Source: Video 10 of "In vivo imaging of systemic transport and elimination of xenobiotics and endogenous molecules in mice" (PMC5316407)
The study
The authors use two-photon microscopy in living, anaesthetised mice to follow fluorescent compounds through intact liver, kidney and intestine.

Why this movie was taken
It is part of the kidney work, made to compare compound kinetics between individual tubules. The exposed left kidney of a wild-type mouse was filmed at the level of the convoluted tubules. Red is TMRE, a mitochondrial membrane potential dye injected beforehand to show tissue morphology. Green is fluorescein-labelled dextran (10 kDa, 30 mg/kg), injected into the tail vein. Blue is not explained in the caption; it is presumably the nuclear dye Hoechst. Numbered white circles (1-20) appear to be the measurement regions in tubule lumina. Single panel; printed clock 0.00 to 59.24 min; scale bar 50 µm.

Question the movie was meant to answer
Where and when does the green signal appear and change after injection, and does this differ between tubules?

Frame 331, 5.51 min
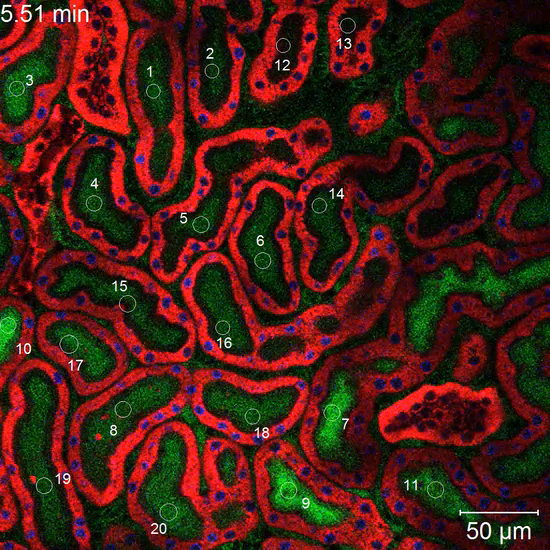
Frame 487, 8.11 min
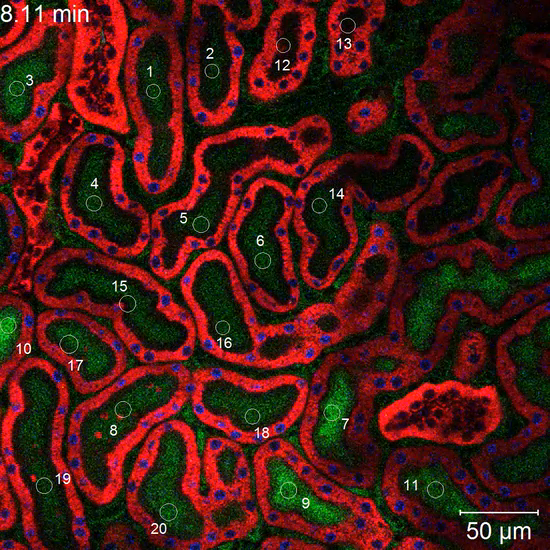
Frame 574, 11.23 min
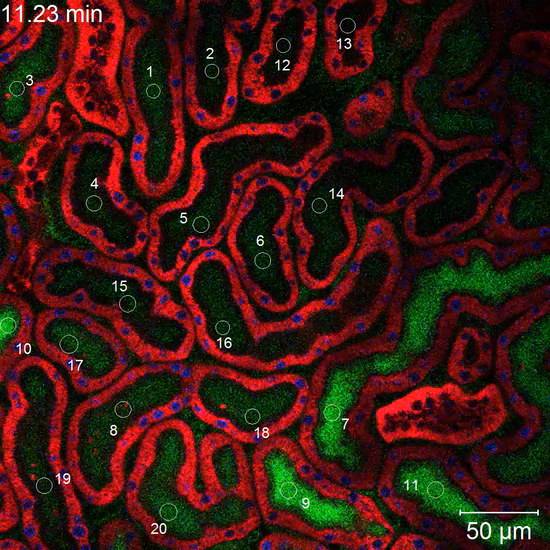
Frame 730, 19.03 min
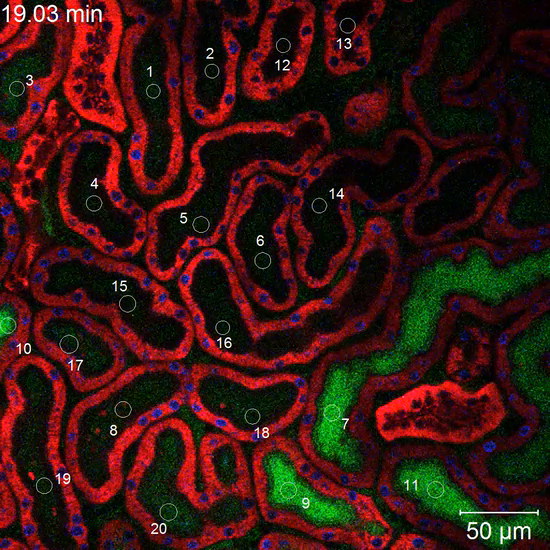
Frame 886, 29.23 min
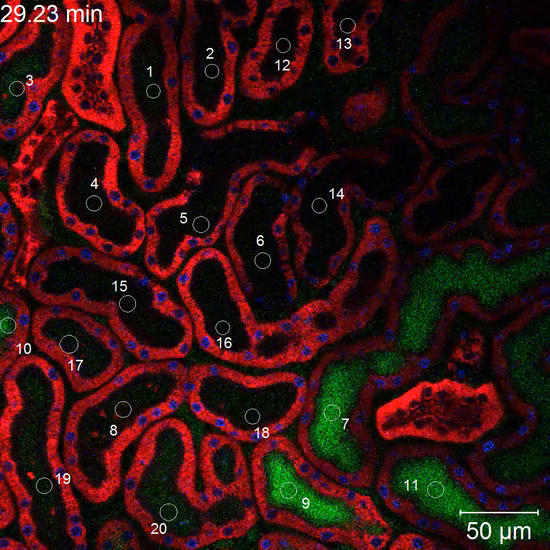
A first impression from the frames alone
Late proximal lumina regain dextran signal after washout had begun, with no rise upstream. Seen: from about 8.4 to 11 min, lumina 7, 9, 11 and the feeding tubule brighten again, hold their level, and peak near 21-22 min. The early lumina keep fading and 10 does not follow. A falling filtered supply cannot do this by itself. Inference: flow may have slowed or been partly held up while water reabsorption continued. A second option the notes did not weigh is pH. Fluorescein brightens as pH rises, proximal fluid is normally acidified, and the epithelium around 7 and 11 is losing mitochondrial potential. Failing acid secretion could therefore raise the signal without raising dextran concentration. Caveat: a focus jump and slower scanning occur at the onset, although brightening continues gradually afterwards.

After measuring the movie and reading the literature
Dextran signal rebounds in late-filling distal tubules
Dye that was washing out of a mouse kidney brightened again in the five late-filling, distal tubules and in none of the fifteen early ones; the paper already plots these rises, and their cause, probably changing flow and water removal, was not tested.

The cause was not tested: that needs a flow measurement and a pH-insensitive dextran, and neither can be had from these files. What can be shown is where and when the signal returns, in one mouse and one field.

It returns only in the late-filling tubules. Of twenty numbered lumina, five brighten between about 8.5 and 12 minutes (7, 9, 10, 11, 20) and none of the other fifteen does. A second rise to about 21 minutes is clear in 7, 9 and 11, marginal in 10, absent in 20, and again absent in all fifteen others. The long tubule joined to 7 does both. After a plateau these lumina fall together from about 44-45 minutes.

The five are exactly those the authors call distal, so 'late proximal' is wrong. Lumen 10 does follow, weakly. Upstream is nearly silent, but lumina 3 and 19 carry a small transient at 19.9 minutes.

The onset is awkward. Scanning slows after frame 490 and focus jumps between 499 and 502; the jump alone lifts lumen 11 by 27%. The signal still climbs afterwards, and the second rise occurs under constant scanning before the next jump. An artefact may shape the first step but does not explain the whole.

The likeliest cause is a change in flow or filtration with water removed upstream, which concentrates dextran although supply is falling. Supporting this, sites peak roughly in the order they first filled, and in the long tubule the second peak lags in the fill direction (0.36 minutes with pooled patches). Evidence against is real: small patches give anything from 0.02 to 0.52 minutes, and 0.08 before the jump; lumen 11 agrees with its fill order, lumen 9 shows no lag; a control across lumen 7 lags as much as the final fall does. The travelling wave is therefore only tentative.

Weaker acid secretion is not excluded. The loss of TMRE beside 7 and 11 that suggested it is a step at the focus jump, with little change through either hump.

In two of three other kidney movies some distal-type lumina brighten again, at other times; the third is too short.

The paper already has this. Fig. 7b plots the same curves, and the text describes 'periodic waves' in distal tubules that may reflect reabsorption, influx and efflux. Concentration of filtered dextran in distal lumens is known (PMC8988037). Only the tentative lag along one tubule is left.

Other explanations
1) Luminal pH (weaker acidification brightens fluorescein), about 15%, not excluded. For: TMRE beside 11 and 7 drops (11: 38 to 19; 7: 59 to 43). Against: those drops fall at the focus jump itself and the walls then barely change through both humps (7: 43, 42, 39, 44; 10: 67, 68, 72, 73); two humps and a later fall are not a one-way failure.
2) Focus jump, drift or scan rate, about 15% as main cause. For: onset coincides, jump alone lifts 11 by 27%; less exposure could ease bleaching. Against: 0 of 15 proximal lumina rise; second rise is within 3 s scanning; fall at 45 min at constant 5 s.
3) Downstream hold-up or widening, about 5% as main cause, could accompany slowing: lumen sections widen (7: 1295 to 2283 px; 11: 1493 to 2143 px by 21 min), but widening persists when signal drops, and drift may alter the section.
4) Renewed plasma dextran, under 5%: three of four interstitial patches do not rise at 11-13 min; the fourth (30 to 53) lies beside lumen 11 and may be contaminated.
5) Tubuloglomerular-feedback oscillation: spacing about 10 min is longer than the usual period (established knowledge); a model predicts slower aperiodic fluctuations (PMC10620968). Two humps cannot test it.

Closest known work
Nearest: PMC5316407, the source paper (opened): same traces plotted, waves named and given a general explanation. Left as new: only a tentative lag along one tubule. PMC8988037 (opened in part): review figure of 10 kDa dextran concentrated in distal and collecting lumens by water removal; same principle, no late rebound in passages read. PMC10620968 (opened in part): nephron-network model, flow oscillation and slower fluctuations; no dye. PMC8050301 (opened in part): rat ischaemia, filtered dextran and sluggish blood flow; no distal rebound in passages read. PMC5341010 (opened): commentary on the source paper, nothing on waves. PMC8210690 (not opened): single-nephron GFR from filtered dye.

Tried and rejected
First ROI set was offset by the sheet caption; corrected in a check. Global gain change: rejected (0 of 15 proximal rise). Spliced or repeated frames: not suggested; red correlation breaks only at 502 and 790. Per-scan bleaching as sole cause of early-lumen decay: decay per frame not constant. Lag at 30-40 min uninterpretable, and lumen 9 runs backward at the first hump and fall (-0.18, -0.26 min). Lag of the 45 min fall withdrawn after the transverse control reached 0.52 min. Right-edge lumen unusable for fill order. Earlier wording that epithelium 'loses' TMRE through the humps withdrawn: the drop is a step at the focus jump.

